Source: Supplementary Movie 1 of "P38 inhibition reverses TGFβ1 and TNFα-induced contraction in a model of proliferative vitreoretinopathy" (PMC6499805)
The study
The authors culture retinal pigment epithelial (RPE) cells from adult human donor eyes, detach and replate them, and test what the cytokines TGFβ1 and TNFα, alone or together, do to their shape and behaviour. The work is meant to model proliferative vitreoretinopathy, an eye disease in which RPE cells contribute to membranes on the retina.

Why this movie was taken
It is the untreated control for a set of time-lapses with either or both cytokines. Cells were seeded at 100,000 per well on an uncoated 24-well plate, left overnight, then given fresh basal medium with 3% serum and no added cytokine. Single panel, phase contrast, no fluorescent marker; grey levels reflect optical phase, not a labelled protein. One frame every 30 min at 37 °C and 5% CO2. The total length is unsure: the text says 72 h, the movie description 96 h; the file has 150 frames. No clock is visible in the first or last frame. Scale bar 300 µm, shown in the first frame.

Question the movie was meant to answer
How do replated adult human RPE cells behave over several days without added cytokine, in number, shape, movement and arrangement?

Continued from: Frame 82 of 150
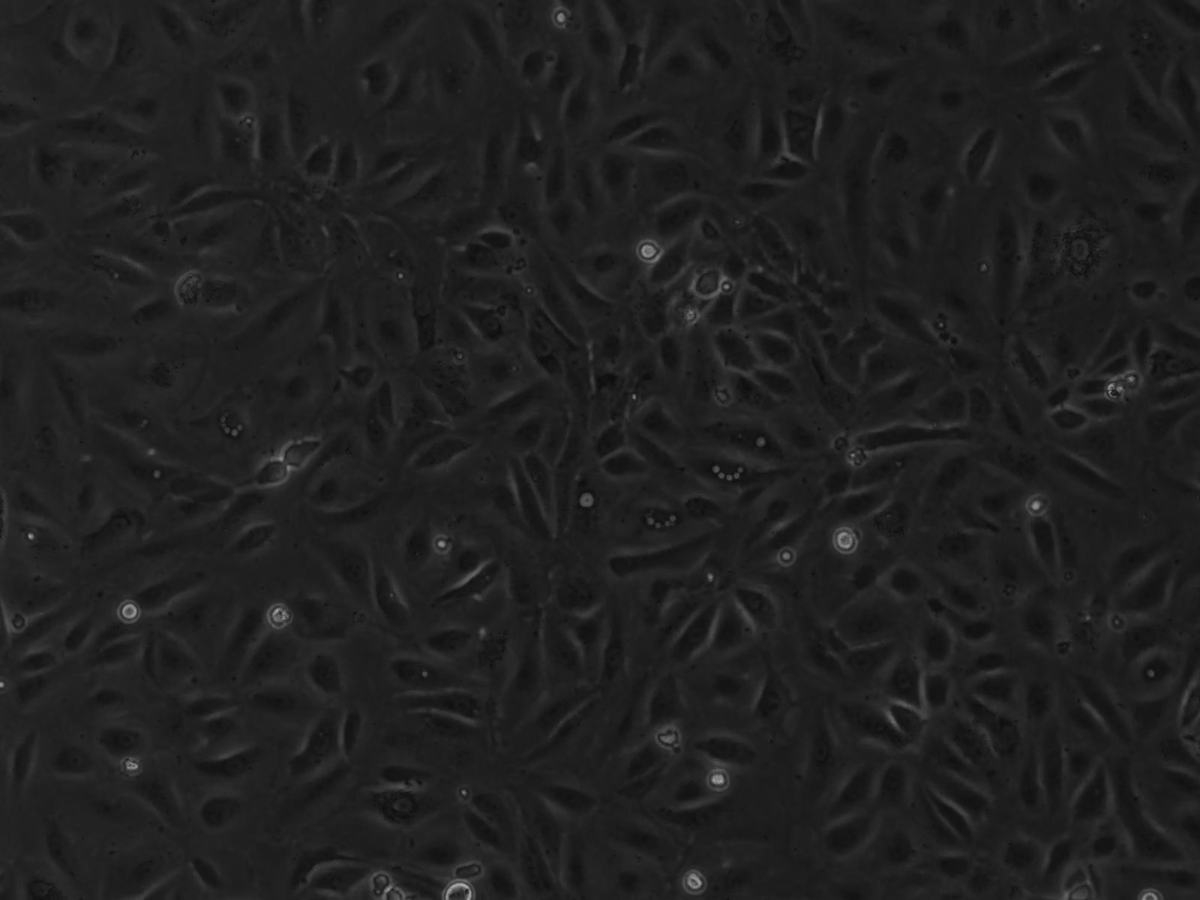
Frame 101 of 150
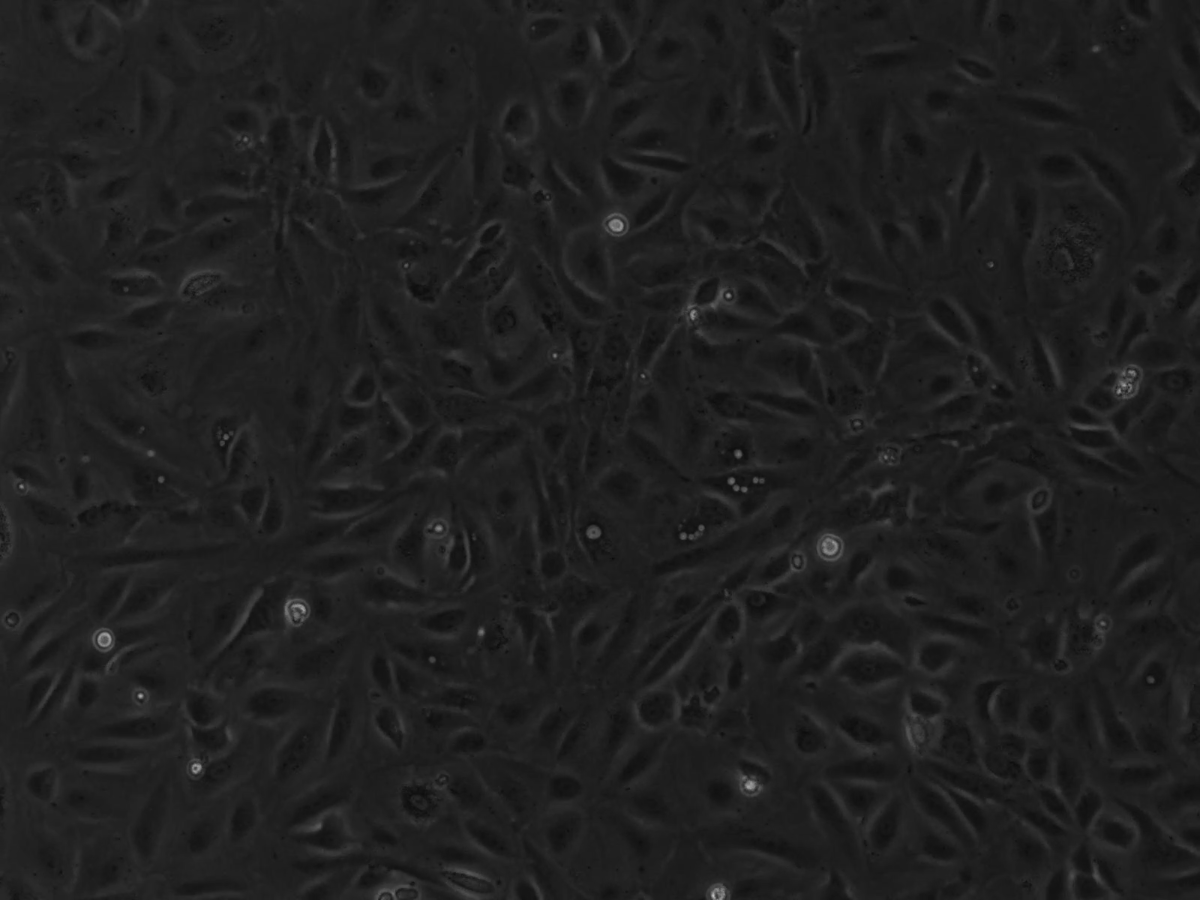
The RPE layer is still dividing and rearranging after filling the plastic, with no sign of settling into a uniform epithelium. The two bright lobes left of the central group flatten into dark, elongated cells that stay end to end, completing that division. Below the central group, two more cells contract and resolve into pairs early in the interval. At left, a cell rounds up about five hours in and becomes two compact cells sharing a straight border, still paired four hours later. A lens-shaped cell at upper right brightens for about 1.5 h and flattens again as one cell, so contraction without division also continues.

The formerly tight cluster keeps spreading into broad or long cells, and below it spindle cells come to lie in a diagonal band. Crowded neighbours probably align by steric contact as they crawl.

Rounding can be reversed after a very long time: the bottom sphere, round for about 21 h, becomes a flat, granular lens within half an hour and stays attached. In the right-hand island, a bright-rimmed, vacuolated cell persists for about six hours, too long for mitosis; stress or partial detachment is likelier. The granule-packed cell remains broad, its granules still around the clear centre.

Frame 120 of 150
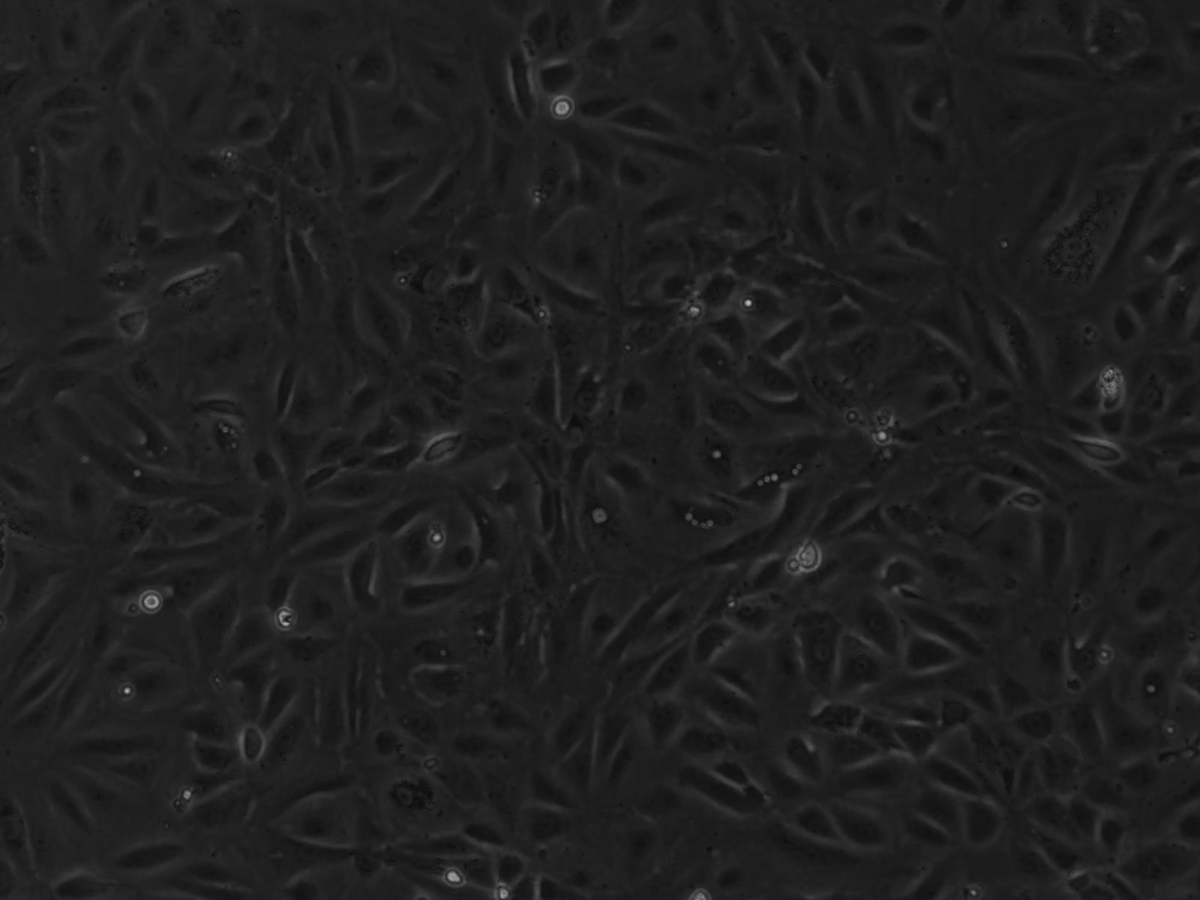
The RPE cells keep jostling within a filled layer, and division goes on, though less often. At lower left, a spindle cell pinches into two dark halves within half an hour; the two then shorten into compact neighbours joined at one end. Near the centre, another flat cell contracts with bright edges, brightens and leaves two small dark bodies, probably a second division.

The granule-packed cell lengthens over about five hours, alongside elongated neighbours, and its granules stretch along the new axis while still surrounding the clear, probably nuclear, centre. It is probably being squeezed as well as crawling. Near the centre, a cell's round inclusions, probably lipid or ingested material, shift from a cluster into a row as its body narrows.

Bright borders still join compact polygons at lower right, beside narrow spindles, so no single architecture has taken over. The bright, vacuolated cell there fades from view, and dark, jagged cells occupy its area late on; re-adhesion or clearance is possible. The sphere near the top drifts steadily upward yet stays round for over nine hours, so it is probably loosely held and carried by moving neighbours. Another becomes lobed and stays so for hours, favouring dying or poor attachment over mitosis.

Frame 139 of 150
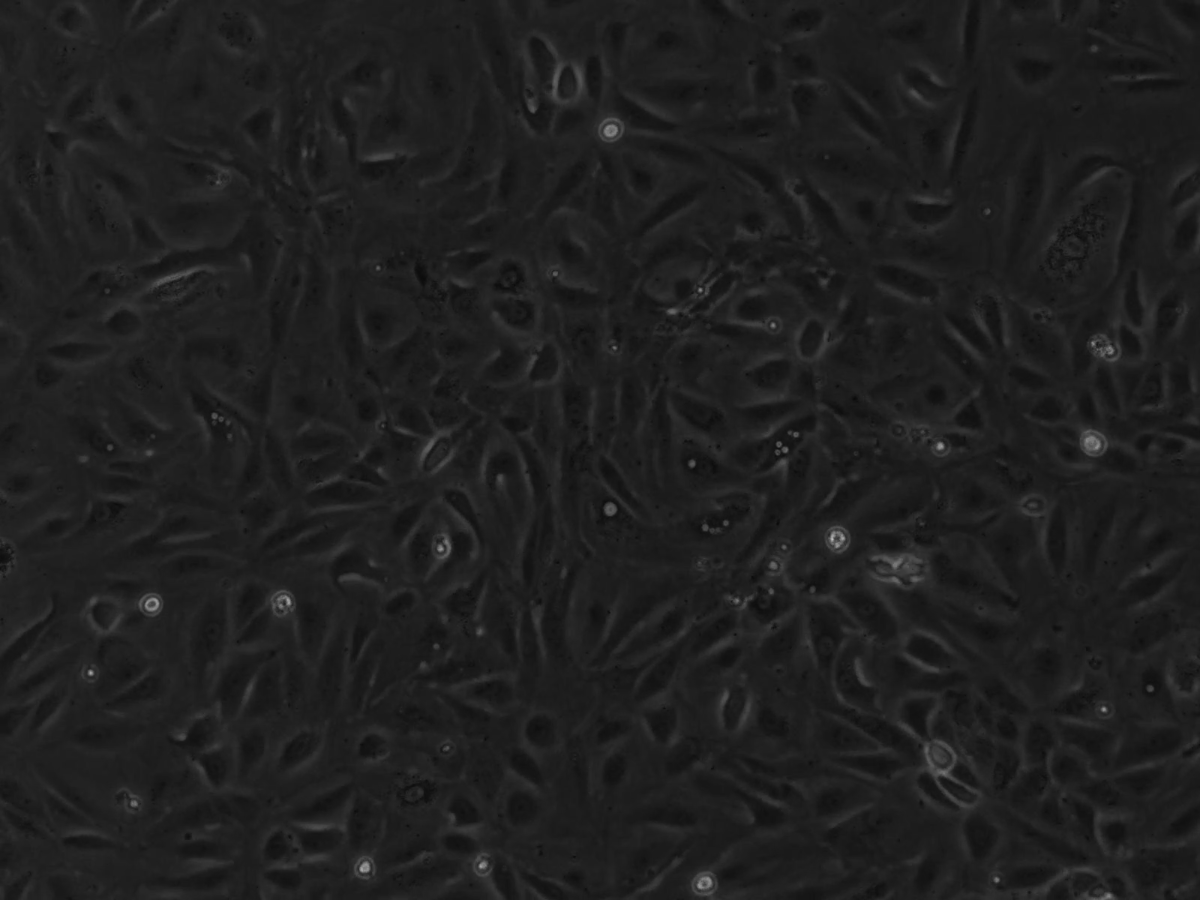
The filled RPE layer keeps exchanging neighbours, and at least one cell divides inside its most tightly packed part. In the compact group at lower right, a flat polygon with a visible nucleus turns dark and angular, and half an hour later two small cells lie there with a bright border between them; over the next two hours they widen into neighbours. Tight packing still permits division.

The dark, jagged cells close by relax early; later a cell there contracts into a bright-rimmed oval that persists for at least three hours. Near the right edge, a lens-shaped cell rounds up and stays a sphere for at least three hours, probably detached or arrested rather than in normal mitosis. The lobed sphere left of it becomes rounder and parts from small bodies beside it, probably blebs or fragments of a dying cell. Just right of that sphere, a curled cell becomes a bright, two-lobed patch late on; division, contraction and collapse all remain possible.

The granule-packed cell broadens a little, its granules still around the clear centre, probably the nucleus. Inclusions near the centre regroup too, so such contents probably redistribute as cell shape changes. The top sphere now drifts down and sideways, still consistent with passive transport.

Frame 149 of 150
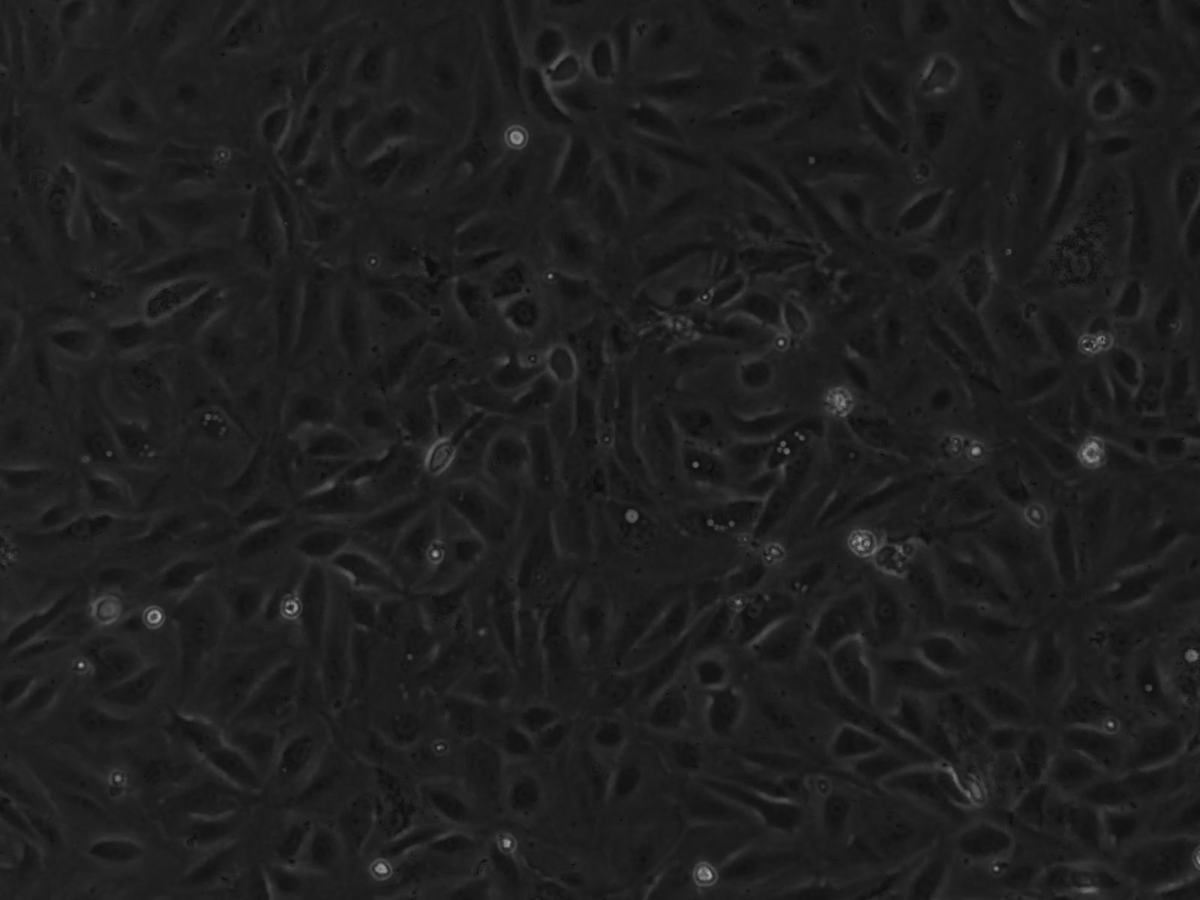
The untreated RPE layer stays filled but has not become a uniform epithelium: compact, angular cells still sit beside spindles and broad cells, and neighbours keep shifting. Division continues to the end. At the tip of the granule-packed cell, a thin neighbour rounds into a bright sphere still tethered by fine fibres; half an hour later two dark cells lie there, one a spindle along the granule-packed cell and one small body across its tip. In the lower central part of the layer, a flat, round cell contracts with bright edges and is replaced by two, forming a tight trio with an older neighbour.

Cell loss accompanies this turnover. The two-lobed patch breaks into blebs and, over five hours, becomes a vesicle-filled cluster instead of respreading, so death is now likelier than division. The long-lived sphere near the right edge turns lobed and granular, which also favours dying over arrest. A new granular sphere right of centre appears only in the last hour; it may have rounded up there or been carried in.

An oval cell near the centre rounds and then narrows again without dividing. The granule-packed cell's outline changes, but its granules stay gathered around the clear centre.

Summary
Adult human RPE normally forms a mitotically quiescent polygonal sheet held by cell-cell junctions (PMC7583629). Here detachment and replating left cells with free edges, and 3% serum alone supported spreading, crawling and division. At 0 h (frame 1) they sat as islands, compact polygons beside spindles, with about a quarter of the plastic bare. By 4-5.5 h (frames 9-12) two cells had each rounded, become a pair and respread. Edge cells alternated between thin lamellae and contracted star shapes, probably as actin protrusion and actomyosin pulling traded dominance, and at least two such stars divided (frames 20-22 and 26-28). At 17-17.5 h (frames 35-36) a polygon inside the compact island became two without breaking its borders. From about 20.5 to 30 h (frames 42-61) uneven fingers of cells nearly closed the largest gap, and by 36 h (frame 73) the layer was almost continuous. Division continued to the end at 74 h (frame 149) but became rarer: at least 14 clear cases in the first 17.5 h against 4 in the last 19 h. Cells kept exchanging neighbours, while a few probably died, without settling into a uniform epithelium.

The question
Untreated replated cells divide, crawl into bare plastic and form a filled but disordered layer. Frames 1, 16, 36 and 82 show islands merging; frames 8-12, 17-19, 35-36, 122-123 and 147-148 show division. A rough count of dark cell bodies rises by about a fifth and levels off near 30 h, when the plastic is filled; thin, flat cells are easily missed, so this is only a guide. Shape stays mixed: compact cells with bright borders persist beside spindles and broad cells in frame 149, so elongation needs no added cytokine, although serum may supply growth factors. Movement continues after filling, mostly as local rearrangement. The sheet never tears open or gathers into mounds, whereas in the companion movie with TGFβ1 plus TNFα the cells pull into dense masses and leave bare plastic. The movie answers movement and arrangement clearly, but number and shape only partly, because one field lacks replicates and cells were not all traced. It cannot show junction proteins or epithelial identity. At the stated interval, the 149 images span 74 h; the last frame of the file is blank.

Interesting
First, the speed of rounding seems to separate division from reversible detachment. Cells that left daughters usually went from flat to paired within about half an hour to an hour and a half (frames 17-19, 73-75), whereas slow or long-lasting rounding often ended in a single respread cell (frames 36-42, 55-66, 61-82), once after about 21 h (frames 51-95). The slow form could reflect adhesion turnover or stress. I am fairly confident of the pattern, not the cause; image a histone reporter with labelled paxillin and myosin, then inhibit ROCK.

Second, compact groups take in daughters while cohesive, both early (frames 35-42) and after the plastic is filled (frames 122-127), yet by frame 149 the original island no longer stands out from the mixed layer. Junctions may allow division but not hold neighbours together indefinitely. Confidence is moderate; track nuclei with labelled ZO-1 or E- and N-cadherin.

Third, the granule-packed cell persists without visible division, and its granules stay around a clear centre, probably the nucleus, from frame 9 to frame 149, while the cloud stretches and shortens with the cell. It could be a non-cycling, pigment- or lipofuscin-rich cell holding granules near the nucleus on microtubules. The persistence is clear, the rest speculative; test autofluorescence, EdU uptake and nocodazole.

